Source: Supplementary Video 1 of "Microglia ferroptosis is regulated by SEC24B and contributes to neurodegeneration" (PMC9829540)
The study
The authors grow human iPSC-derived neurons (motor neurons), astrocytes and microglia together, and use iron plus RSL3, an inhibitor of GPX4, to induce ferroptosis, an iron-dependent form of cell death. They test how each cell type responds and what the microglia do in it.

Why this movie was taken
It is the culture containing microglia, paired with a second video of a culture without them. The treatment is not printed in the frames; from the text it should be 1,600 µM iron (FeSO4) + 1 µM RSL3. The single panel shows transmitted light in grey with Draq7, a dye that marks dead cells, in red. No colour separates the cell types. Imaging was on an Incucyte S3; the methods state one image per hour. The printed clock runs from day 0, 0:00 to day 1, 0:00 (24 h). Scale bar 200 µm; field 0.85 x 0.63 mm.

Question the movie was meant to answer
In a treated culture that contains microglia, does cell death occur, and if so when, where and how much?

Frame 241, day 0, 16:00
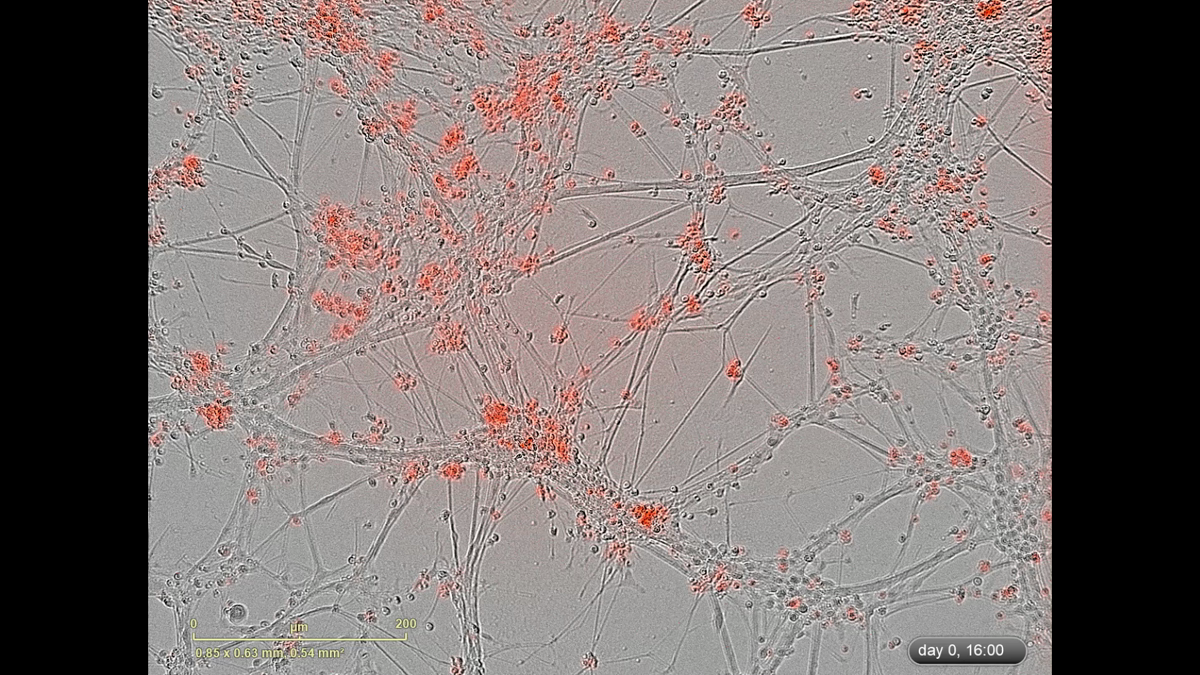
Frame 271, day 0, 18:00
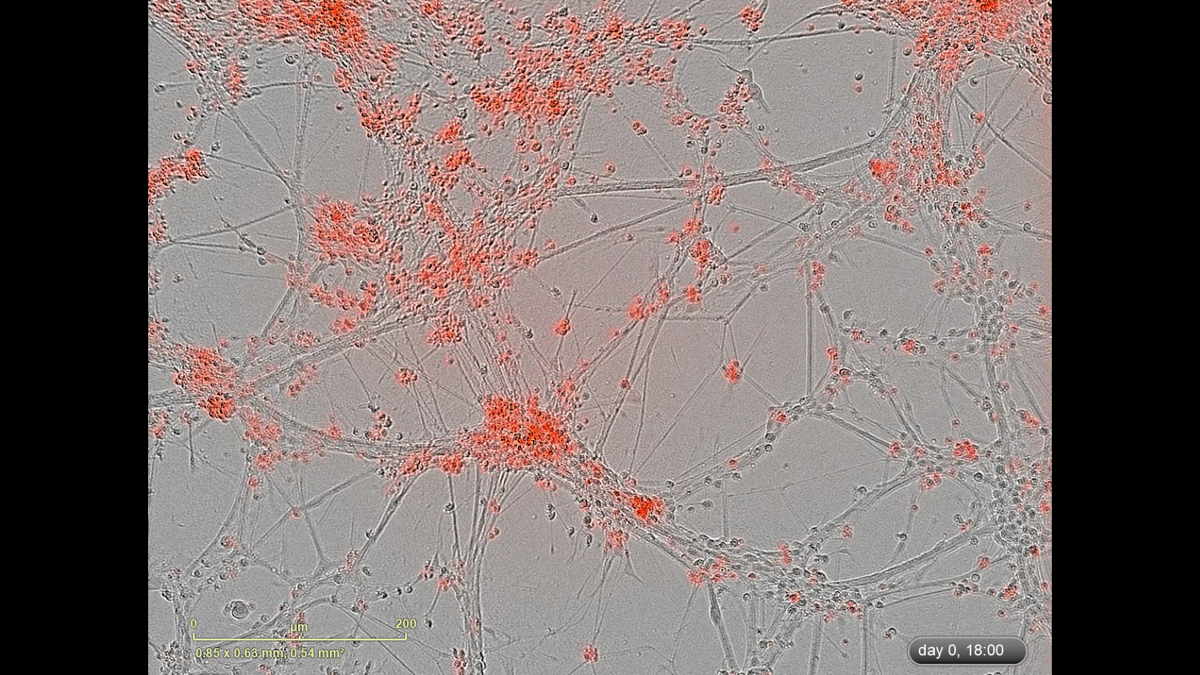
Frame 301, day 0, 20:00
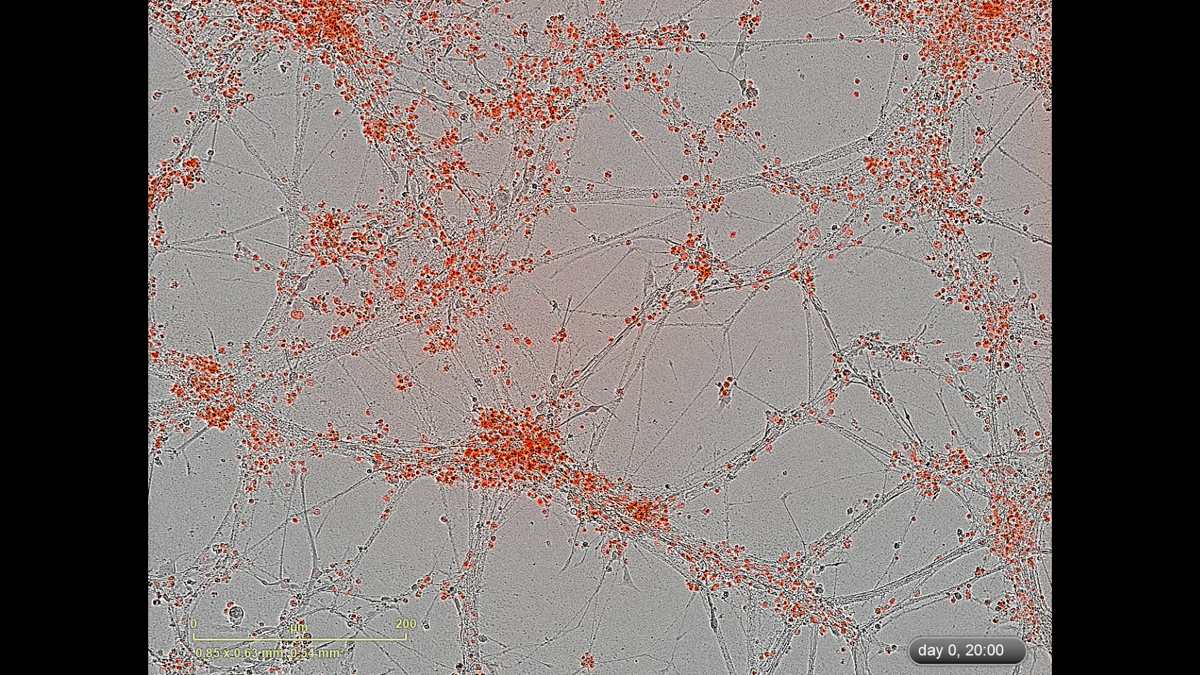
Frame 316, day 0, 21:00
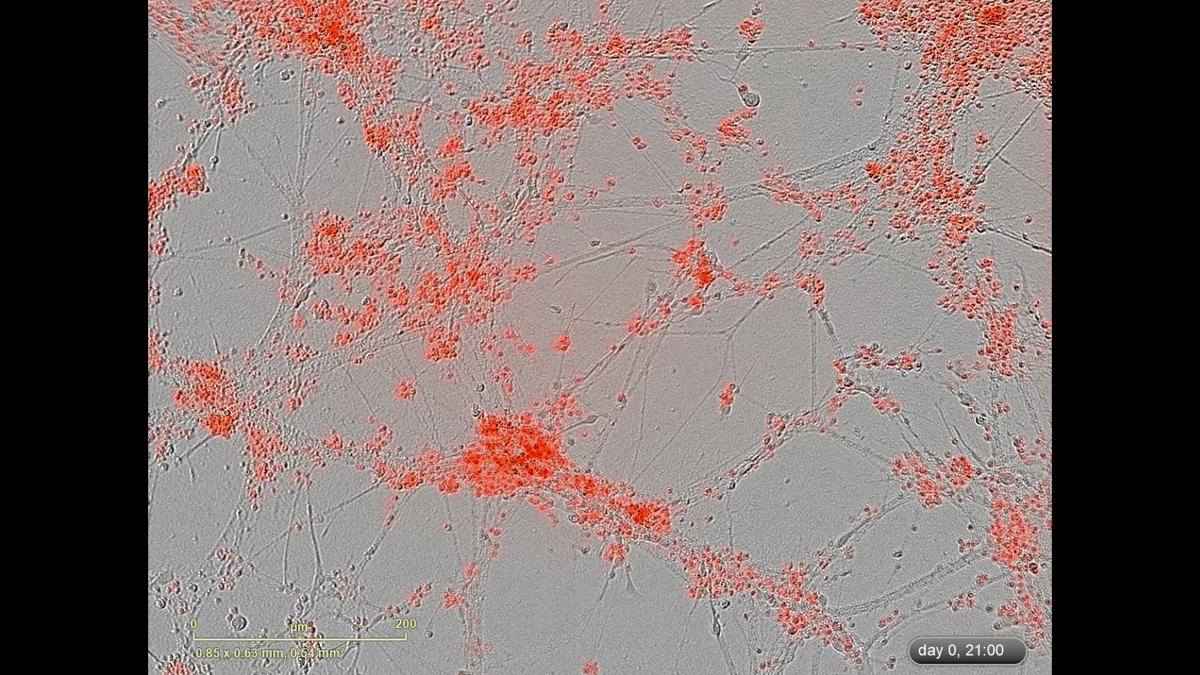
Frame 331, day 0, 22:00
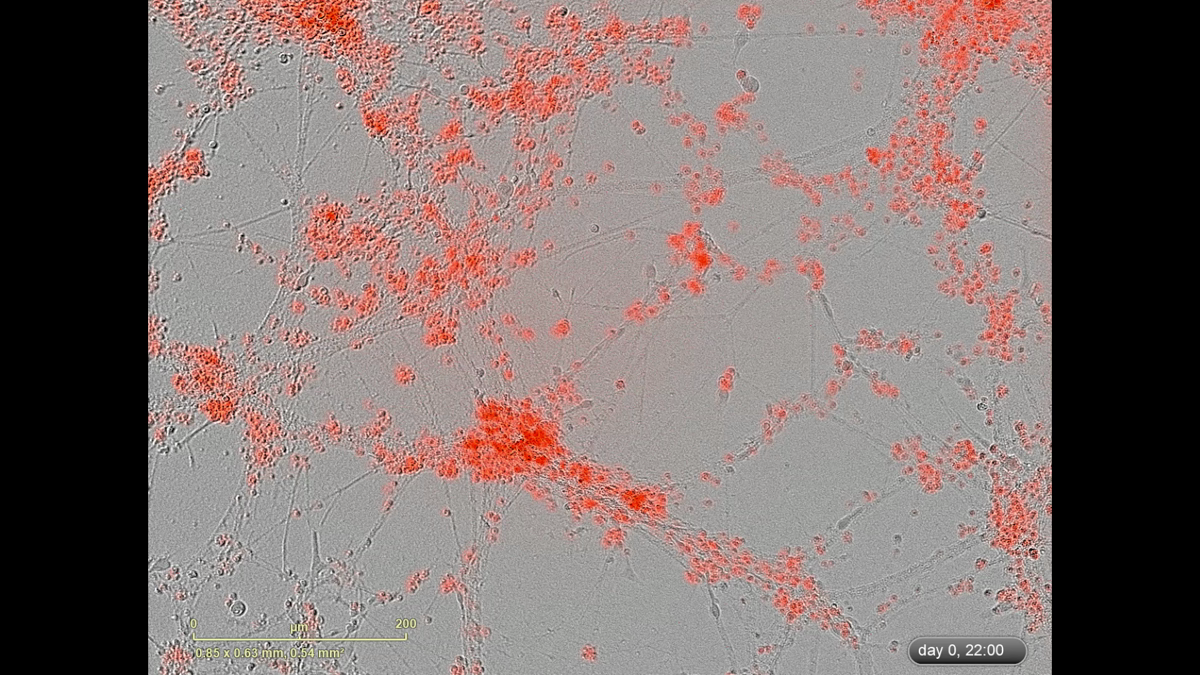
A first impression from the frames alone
The late death phase crosses the culture in order, without a sharp front. Seen: after a slow stretch (13:00-16:00), the upper-left aggregates gain many Draq7-positive cells by 17:00, the far-left node, central and upper-right aggregates by 18:00, and the far-right and lower cables at 19:00-21:00. My earlier estimate of the drift was about 3 µm/min. Known: ferroptosis can travel between cells as a trigger wave in some cultured lines. Inference: a diffusible or contact-borne signal may relay death through a mixed human neural culture, with gaps of open ground crossed by neurites. A gradient of reagent, oxygen or cell density, or different cell types by region, would give the same order. With hourly images and one field, the order is firmer than the speed or cause.

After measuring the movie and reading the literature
Late cell death crosses the culture diagonally
In one field of a human neuron, astrocyte and microglia culture treated to cause iron-driven death, scattered early deaths are followed by a second burst that starts at the upper left and reaches the lower right about four hours later, but one hourly-imaged field cannot show whether death is passed between cells or the cells die in a preset order.

The test that would settle the cause, direction of spread in other fields or wells, could not be run: this is one field, and the no-microglia movie has only 23 late objects of 148. What follows establishes an order, not a mechanism.

Two phases of death follow one another. During the first half day cells stain with Draq7 here and there; the paper attributes such early deaths mainly to microglia and the step near 20 h to neurons. No label identifies cells in this movie.

The late phase crosses the field diagonally. Among 472 late objects, 133 of 158 nearest the upper left are positive by 18 h, but only 37 of 158 in the far third. Half-rise times run from about 16.5 h at the upper left to 20 h or later at the lower right. Position explains a third of single-object variance and three quarters of tile means; apparent speed is 3.2 um/min (2.6-4.0). Fixed thresholds keep the direction but weaken the fit (R2 0.07-0.13) and raise the speed to 4-5; including 13-14 h lowers R2 to 0.15. The edge is broad, about an hour, equal to the imaging interval. Unstained somata in the lower right at 18-19 h rule out focus as the whole cause.

The informative contrast is internal: 174 early deaths have no order in time, though the same analysis would have detected the late slope 98% of the time.

Relay between cells is plausible. Beyond the overall slope, neighbours within about 50 um die at similar times, weakly (correlation 0.10), and hardly at all beyond that. The speed resembles published waves. But no origin lies clearly in the field, cables predict no better than straight lines, and cells of one cluster might simply share a state. The strongest rival is microglial load: early-death density correlates with earlier late onset (r -0.54 at broad scale), though position remains the larger term. A preset gradient acting only on neurons also remains open.

The paper reports the two-step timing, its need for microglia and its block by inhibitors, as counts and stills; I found no spatial order in its text searches, the five figures viewed or the supplements. The nearest paper describes wave-like ferroptosis in human iPSC neurons without microglia. What is left as new is a measured sweep in one microglia-containing culture, following an unordered early phase. Mapping neighbouring fields and adding liproxstatin-1 at 16 h would separate relay from preset order.

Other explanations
1. Graded microglial load, without relay (about 35%). For: microglia sensitise neurons (paper); local early-death density predicts earlier late onset, r -0.24 at 20 px to -0.54 at 160 px smoothing (shift null p 0.003 and 0 of 300). Early/final red area is 0.10, 0.15, 0.09, 0.10, 0.05 in five bands along the axis. Against: position stays the larger term in joint fits (0.48 and 0.51 v -0.33 at 160 px), and the ratio is not monotonic. Microglia are not labelled, so early red is only a proxy.
2. Preset gradient of reagent, oxygen, medium depth or well position (about 20%). One field gives one direction, so it cannot be excluded. Against: 174 early deaths show no such slope with 98% power, and field-edge distance explains nothing; but neurons may respond to a gradient that microglia ignore, and the field's place in the well is unknown.
3. Cell density or cluster size (about 4%): density R2 0.06; all non-positional covariates 0.13, 0.38 with position.
4. Focus, illumination or threshold artefact (about 1%): direction survives several thresholds and direct viewing, though strength and speed depend on threshold.

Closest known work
Nearest: PMC12618564 (opened): human iPSC-derived neurons under antioxidant depletion; axonal degeneration and ferroptotic death spread 'in a wave-like manner' in tiled time-lapse. Same: human neurons, wave-like neuronal ferroptosis. Differs: chronic oxidative stress, no microglia. Left as new here: a measured direction and apparent speed in a microglia-containing tri-culture under iron+RSL3, and its absence in the early phase.
PMC11639682 (opened): ferroptotic trigger waves at about 5.5 um/min over >=5 mm in RPE cells, crossing gaps up to about 118 um. Same: ordered death at similar speed. Differs: one cell type, erastin, light-started, tested causally.
PMC13440254 (opened): review; RSL3-type propagation is localised unless glutathione is depleted.
PMC11947162 (not opened; abstract): spread by membrane contact and extracellular iron after GPX4 degradation.
PMC10840184 (opened): microglial ferroptotic stress kills neurons through conditioned medium; no spatial order in the passages read.
PMC13238601 (opened): similar tri-culture with iron+RSL3; no spatial order in the passages read.

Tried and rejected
Brightfield neurite fading as a second clock: sign flips with focus, inconclusive. Network v straight-line distance: no difference. Radial source: none located inside the field; a quadratic surface adds nothing (R2 0.348 v 0.341). Edge, density, illumination and final brightness as sole explanations: weak. Direction in the no-microglia movie: too few late deaths. Nearest-neighbour residual correlation of 0.24 taken at face value: partly overlap of measuring windows, 0.10 beyond it. A check returned nothing and was rerun in parts.

